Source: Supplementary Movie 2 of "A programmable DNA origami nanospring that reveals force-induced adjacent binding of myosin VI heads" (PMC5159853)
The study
The authors build a coil-shaped spring from folded DNA and use it to apply force to single motor proteins in vitro while imaging them by fluorescence. There are no cells; the proteins are purified.

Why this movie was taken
It is a basic test of the spring-motor complex. One end of the nanospring carries a single DNA-coupled dimer of recombinant human myosin VI; the other carries chemically inactivated rabbit skeletal myosin II, which serves to fix that end to actin. Actin filaments on the cover glass are not fluorescent and, like the myosins, are not seen. The only label is TAMRA on thirteen staple strands spread evenly along the nanospring, so the bright signal is the spring itself; the shape and centre of its image are used to estimate its length. Single-panel TIRF microscopy, 10 Hz frame rate, ×10 playback; the related figure gives 2 mM ATP plus 100 µM ADP. No clock or scale bar is visible in the frames supplied.

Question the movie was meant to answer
Does the shape or position of the nanospring image change over time when a single myosin VI is attached, and if so, how?

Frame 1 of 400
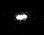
A single myosin VI dimer is about to be tested against an elastic load, a coiled DNA spring whose far end is held on actin by chemically inactivated myosin II. From other work, myosin VI uses ATP to walk hand over hand toward the minus end of actin, in steps of roughly 30 nm, with at least one head usually bound. Because the myosin II anchor should not cycle, each forward step should uncoil the spring further and raise the backward pull on the motor. If the motor lets go, the spring should recoil toward its anchor. The added ADP probably lengthens the time each head stays bound. Spring length therefore serves as a readout of both motor position and force.

At this moment the spring already looks extended: the TAMRA along it forms one continuous streak about twice as long as wide, rather than the round spot expected from a compact, relaxed coil. Its long axis probably follows the unseen actin filament. Myosin VI may already be holding tension, but one frame cannot exclude a slack spring stretched out by its attachments, or show which end carries the motor. The signal is saturated, so irregularities in its outline do not reveal individual coils.

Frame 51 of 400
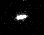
The spring stays stretched throughout this interval, so both of its ends appear to remain held. The TAMRA streak keeps nearly the same length, tilt and position, and the small changes in its outline are no larger than the flicker between neighbouring frames. If each movie frame is one camera frame, this lasts about 5 s. A spring tethered at only one end should recoil or swing about its anchor, and neither is visible.

Myosin VI is probably holding its end on actin against the spring's pull, with forward stepping stalled or balanced by backward steps. In other single-molecule work, backward load and ADP both slow myosin VI's release from actin, favouring such anchoring. Single steps of about 30 nm could still be hidden within this saturated, blurred image. Nonspecific sticking of the motor end would look the same, and only later stretching or recoil could separate these possibilities.

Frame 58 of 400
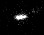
The spring remains extended and apparently held at both ends: the TAMRA streak keeps its length, tilt and position, and its changing edges stay within frame-to-frame flicker. Nothing here shows net stepping or recoil by myosin VI.

If movie and camera frames correspond one to one, this interval is only about 0.7 s. In other single-molecule work, unloaded myosin VI takes a few steps per second at saturating ATP, and ADP or backward load slows it. Few steps would therefore be expected, and one or two could go unresolved in this saturated image, so this short pause adds little evidence for a stall.

The steady length says more about attachment. A freed spring this small should relax within milliseconds, so a lasting release would probably appear as a sudden shortening between frames. A detachment and rebinding within one exposure could be missed, and a nonspecifically stuck end remains possible.

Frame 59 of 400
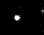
The stretched spring has lost its hold at one end and recoiled, most likely because myosin VI let go of actin. Between consecutive frames, about 0.1 s if movie and camera frames match, the TAMRA streak collapses into a compact, nearly round spot. The spot sits at one end of the spring's former length, so that end stayed attached while the other was pulled in. Backward stepping at a few steps per second would be too slow, whereas elastic recoil fits easily.

The recoil shows that the spring had been storing tension, which argues against the slack spring considered earlier. It also makes permanent nonspecific sticking of the released end unlikely. The retained end is probably the inactivated myosin II anchor, since myosin VI cycles with ATP and a backward load can end its run. Failure of the anchor remains possible, as does breakage of the spring, because saturation hides any loss of dye. Renewed stretching from this same spot would favour a detached motor that rebinds.

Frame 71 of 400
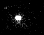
Myosin VI has probably rebound actin and begun pulling the spring out again, though this is only an early hint. For the first half of the interval the TAMRA spot stays compact and nearly round, as expected if the spring is relaxed on its remaining anchor. It then widens progressively into a short oval: one side stays almost in place while the other advances, shifting the image centre slightly that way. This gradual, one-sided growth contrasts with the single-frame recoil and suits a motor adding a few roughly 30 nm steps in about 1.2 s, if movie and camera frames match.

The retained attachment and renewed lengthening make breakage of the spring less likely. The change is still small, however, and a tethered spring reorienting by thermal motion could look similar. Continued extension in the same direction would favour stepping. The faint strands around the spot are too close to background and compression noise to read as freed DNA.

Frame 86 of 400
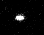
Myosin VI has most likely rebound actin and is now holding the spring partly stretched. The lengthening continues for only about the first 0.5 s, if movie and camera frames match. The TAMRA image grows from a short oval to roughly 1.7 times as long as wide, its advancing edge moving the same way as before while the opposite edge stays put. For the remaining second, the length fluctuates without clear further growth.

This sustained, one-sided extension makes thermal swinging of a singly tethered spring less likely and supports a fixed anchor with a motor pulling the other end. Rapid growth followed by a pause would fit stepping against little force at first, then slowing as the spring resists. The plateau is brief, however, so chance dwells or the ADP could also explain it. Some of the gain may come from a head rebinding farther along actin, and individual steps are unresolved.

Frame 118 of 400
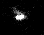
Myosin VI most likely resumed pulling after a pause, so the plateau noted earlier was not a lasting stall. Over about the first second, if movie and camera frames match, the spring makes no net gain and for about 0.4 s its bright part is shorter. Its motor-side end then advances within about 0.3 s to make the TAMRA image roughly a sixth longer than at the plateau, while the anchored end stays put. That length holds for about 1.5 s. A dwell, possibly with a slip or backward step, followed by several quick forward steps would fit, although a motor end briefly out of view or a head rebinding farther along actin would look similar.

As the spring lengthens, its axis also swings by about 7°, so the motor end does not follow one perfectly straight path away from the anchor.

In the last 0.4 s, the bright part of the spring is slightly shorter again, with dim signal beyond its motor-side end. This could be a small backward slip or flicker, but not a full recoil to the compact state. The faint plume beside the spring is probably another labelled DNA structure diffusing past during the exposure. A loosened part of this spring is possible, but would need to persist to be convincing.

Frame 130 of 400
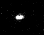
Myosin VI most likely lost a little ground without letting go, and then held the spring partly stretched. Over roughly the first 0.4 s, if movie and camera frames match, the motor end settles back so that the spring is about an eighth shorter; a plume passing beside the spring partly hides this. The TAMRA image then stays about 1.7 times as long as wide for the remaining 0.8 s, varying only within flicker, while the anchored end stays put throughout.

The spring does not regain its longer extension, so the shortening that began just before looks more like a small backward slip or one or more backward steps than flicker. In other single-molecule work, myosin VI takes occasional backward steps of about 40 nm, which are thought to become more frequent under backward load (PMC3601099). A quick detachment and rebinding closer to the anchor remains possible. The shortened spring keeps the tilt it had when longer.

The plume is gone within about 0.3 s, which favours a passing labelled structure or brief background over a persistently loosened part of this spring.

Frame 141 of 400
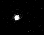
Myosin VI has most likely let go of actin a second time, and the spring has recoiled onto its anchor. The TAMRA image keeps its stretched length for about 1 s, if movie and camera frames match. It then collapses between two consecutive frames, about 0.1 s, into a compact, nearly round spot at the same end as after the first release, with no gradual shortening resolved.

Repeating the cycle of recoil, one-sided stretching and recoil argues strongly for a reversible motor attachment and a lasting anchor, probably the inactivated myosin II, rather than a broken spring. The spot reaches slightly beyond the former anchored edge, as it also did after the first release, perhaps because the slack coil can now fluctuate to both sides of its tether; a small anchor slip is also possible.

This release came from a shorter extension than the first, so detachment probably has no fixed threshold length. Spring load may hasten it, but two events cannot separate load from chance.

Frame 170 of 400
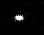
Myosin VI has most likely rebound actin a second time and is stretching the spring again. The TAMRA image stays compact for roughly the first 1.4 s, if movie and camera frames match, while the motor probably hangs free on the slack, anchored spring. The first steps could also fall here, hidden by optical blur. Over the next 1.5 s or so, the spring lengthens progressively to about 1.7 times as long as wide, similar to the earlier plateau, with no sign yet of a halt.

The anchored end stays nearly in place and the motor end advances in the same direction as before. Repeated extension along one line fits a motor following the fixed polarity of one actin filament, and is hard to explain by random swinging or sticking. The stable anchored edge makes the small anchor slip suggested earlier less likely. The tether keeps the released motor near its track, which probably helps it rebind within seconds; individual steps remain unresolved.

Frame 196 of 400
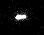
Myosin VI keeps pulling without letting go, most likely stepping along actin against a steadily stretching spring. Over about 2.6 s, if movie and camera frames match, the TAMRA image becomes nearly 30% longer and reaches about twice its width. The motor end makes nearly all of that advance, while the anchored edge draws in only slightly.

The lengthening is close to steady, without a pause that stands out from flicker, as expected if several steps each second blur together in this image. As it lengthens, the spring's axis swings by about 7° toward the tilt it had at the start and late in the first re-extension.

The spring has now passed the earlier plateau and is within about a tenth of its starting length, so that plateau was probably not the motor's load limit. It also suggests that myosin VI produced the initial extension by walking, rather than the spring having landed already stretched. The load should be rising, but without a calibration its size cannot be read here.

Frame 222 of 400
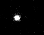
Myosin VI slowed as the spring approached its longest extension, and has most likely let go of actin a third time. For about 2.4 s, if movie and camera frames match, the TAMRA image stays a little over twice as long as wide. Its motor end still creeps forward, lengthening the spring by about 5%, at only about a third of the speed of the preceding stretch, and in the last second it no longer advances clearly. In other work, myosin VI's forward stepping slows under backward load (PMC3601099), so rising spring force is a likely cause. ADP-prolonged dwells or an obstacle could look similar.

The spring then collapses within 0.2 s. One frame catches the change: the bright part already sits at the anchored end while a dim trail still reaches toward the former motor end, as expected if the release fell within that exposure. The compact spot again reaches slightly past the former anchored edge. Its recurrence fits a slack coil lying around its tether, or concentrated dye broadening the saturated image, better than an anchor slip.

This release follows a longer extension than the second, which strengthens the view that detachment is a chance event without a fixed threshold length, though load may still make it more likely.

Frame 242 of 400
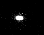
Myosin VI has most likely rebound actin a third time and is starting to stretch the spring again. The TAMRA image stays compact for about 1.4 s, with at most a slow creep of its motor-side edge, if movie and camera frames match. Over the last 0.6 s it becomes a short oval a little over one and a half times as long as wide, much of the gain coming within the first 0.2 s of that growth. Several forward steps against a still weak spring would fit, although a head rebinding farther along actin could add to the sudden early gain.

The motor end advances in the same direction as in earlier cycles, while the opposite edge draws in slightly. This drawing-in fits a slack coil around its tether being pulled into line, with its dye spread out, and so supports the earlier view that the anchor did not slip.

A third return along nearly the same line further favours a tethered motor repeatedly finding the same track.

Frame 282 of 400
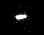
Myosin VI most likely stays bound and keeps walking along actin, drawing the spring out to nearly its longest extension of the earlier cycles. Over about 4 s, if movie and camera frames match, the TAMRA image becomes about 40% longer and ends a little over twice as long as wide. Nearly all the gain is at the motor end, while the anchored edge draws in only slightly.

The spring lengthens during roughly the first 0.6 s, holds almost constant for about 1.4 s, then lengthens steadily for about 2 s. A dwell between two runs of forward steps would fit, although individual steps are unresolved. The dwell falls at about the same extension as the first plateau, which the second re-extension passed without an obvious pause. Chance or ADP-prolonged dwells could produce it, and so could a feature of the track that does not always hold up the motor.

After the dwell the motor end advances about as fast as it did at this length in the previous cycle, but more slowly than when this stretch began from the slack spring. That fits resistance building up as the coil is drawn out, although blur of the compact image distorts the earliest speeds.

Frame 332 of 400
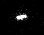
Myosin VI most likely keeps its grip on actin and holds the spring near its longest extension, with almost no net forward progress. Over about 5 s, if movie and camera frames match, the TAMRA image stays a little over twice as long as wide. Its motor end creeps forward by about 5% of the spring's length around the third second and then gives part of that back, far slower than the advance that brought it here. The motor end also dims and brightens by turns, so still smaller changes are within flicker. No full release occurs.

The spring has now been held near this length three times: at the start, before the third release, and here. Arriving there at falling speed suggests a stall, where forward steps are blocked or balanced by backward ones, with resistance rising steeply as the coil straightens. A later DNA nanospring of the same family does stiffen as it extends (PMC13016605). The end of the actin filament or an obstacle at a fixed place could set the same limit, and ADP could lengthen the dwell.

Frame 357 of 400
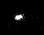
Myosin VI has most likely lost part of its hold near the spring's longest extension, with a clear intermediate length on the way down. The TAMRA image stays a little over twice as long as wide for about 1.5 s, if movie and camera frames match. Within about 0.1 s, the motor end then retreats by about a quarter of the image length while the anchored end stays put, and this shorter state lasts roughly another 0.9 s. A hold that long is not just a frame caught in mid-recoil. A backward slip that regains its grip, rapid backward steps, or a release with rebinding nearer the anchor would all fit. The shortened spring keeps the tilt of the long one.

In the last frame, the motor end has retreated again and the opposite edge reaches past its former position, as in earlier full releases. The image is still oval, however, so a complete recoil is not certain; a release caught during the exposure, an off-centre slack coil or a small anchor slip remains possible. Gradual dye bleaching would not explain the abrupt first shortening. The motor evidently does not always give up its tension in one drop.

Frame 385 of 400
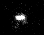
Myosin VI has most likely completed a fourth release, rebound actin and started pulling the spring out again. In the very next frame, about 0.1 s later if movie and camera frames match, the TAMRA image is a compact spot at the anchored end, so the preceding oval was a passing stage of a full recoil.

The spring stays compact for about 1.3 s, then lengthens over roughly another 1.3 s to almost twice its width. Its motor end advances quickly for about 0.3 s, makes little net progress for about 0.5 s, then advances again, probably in several unresolved forward steps. A shortening during the pause lasts a single frame and may be flicker or a brief slip. The new stretch lies at a shallower tilt than the spring had before the release. The opposite edge returns to nearly its former place, making the anchor slip suggested before unlikely.

This return shows that the motor remains active after holding near the longest extension, so that hold was not permanent inactivation. The new haze around the spring appears only at the end and may be passing labelled DNA or background; it does not establish damage.

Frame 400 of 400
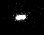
Myosin VI most likely stays bound through the end of the movie, pausing and then pulling the spring out a little further. For about the first second, if movie and camera frames match, the TAMRA image makes no net gain. Over the last 0.5 s its motor end advances, lengthening the image by roughly a tenth to nearly twice its width, while the anchored end stays within flicker. A dwell followed by one or a few forward steps would fit, but the gain is small and steps are unresolved.

The haze is largely gone within 0.2 s, favouring passing labelled DNA or background over damage.

The movie thus ends mid-cycle, short of the longest extension. Four releases, each followed by re-extension along the same line, show a reversible load cycle: the motor probably stores elastic energy in the spring by walking, loses it on detachment, and rebinds because the anchor keeps it near actin. Whether load, ADP or the track limits the longest holds remains open.

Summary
A single myosin VI dimer, not seen itself, most likely walks along unlabelled actin and stretches a TAMRA-labelled DNA spring whose other end is held, probably by inactivated myosin II. Walking stores elastic energy in the spring; when the motor lets go, the spring recoils to its anchor, which keeps the motor near its track. Times assume one camera frame per movie frame (40 s in total).

The spring starts extended, a little over twice as long as wide, and recoils at 5.9 s. It re-extends from about 6.6 s with a plateau, lengthens further at about 10 s, shortens partly at about 12 s and recoils at 14.1 s. A third stretch grows steadily from about 15.5 to 20 s, slows near the longest extension and recoils at about 22 s. A fourth starts at about 23.6 s, pauses from about 25 to 26 s, grows to about 28 s and holds for over 6 s. At 34.8 s it drops to an intermediate length for about 0.9 s and then becomes compact at 35.8 s. A last extension starts at about 37 s and is still under way at 40 s.

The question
Yes: with the motor attached, the spring's image changes repeatedly between a compact spot and an elongated streak. It lengthens over seconds, mostly at one end and along nearly the same line, so its centre shifts toward the motor end; full releases then shorten it within about 0.1–0.2 s, returning it to the anchored end. Frames 58–59, 140–141, 220–222 and 356–358 show the releases; frames 114–122 and 347–348 show partial shortenings; frames 66–113, 155–220, 236–283 and 371–400 show the extensions and their pauses.

The movie answers clearly that shape and position change, and how. It answers only partly why: motor, actin and individual steps are unseen, saturation limits length measurement, and there is no motor-free or ATP-free control. A related movie of the study, with a quantum dot on myosin VI, supports the reading: the dot sits on the end that advances and jumps back toward the anchor at recoil. The compact spot there also reaches past the former anchored edge, so this is probably normal for a slack spring and not an anchor slip.

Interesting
The spring is held near a similar greatest length at the start, at about 20–22 s and at 28–34.7 s. In the third stretch its motor end slows to about a third of its earlier speed before this limit, and during the long hold it barely creeps. This could mean stall against a stiffening spring, or a fixed obstacle or filament end. Confidence is moderate that the length recurs and that the approach slows, low about the cause. Labelled actin and springs of different stiffness would test it: stall length should change with stiffness, an obstacle's position should not.

Twice the spring shortens partly, by about a seventh at 12 s and a quarter at 34.8 s, and then holds for 1.9 and 0.9 s before full release. Both times it keeps the tilt of the long spring, about 6–10°, whereas springs of similar length on their way out mostly lie within about 3° of level. The motor end therefore may not simply retrace its path. Myosin VI may slip or step backward and regrip, or release and rebind nearer the anchor, perhaps at a different place on the track. Confidence is good for the partial drops, moderate for the tilt difference, low for the mechanism. Faster, unsaturated imaging with a labelled motor and actin could separate these.

Release follows both shorter (14 s) and longer (5.9 and 22 s) extensions, so there is probably no fixed threshold length. Confidence is moderate; four releases cannot show whether load or ADP changes the release rate. Measuring bound times across many complexes, spring stiffnesses and ADP concentrations would test this.

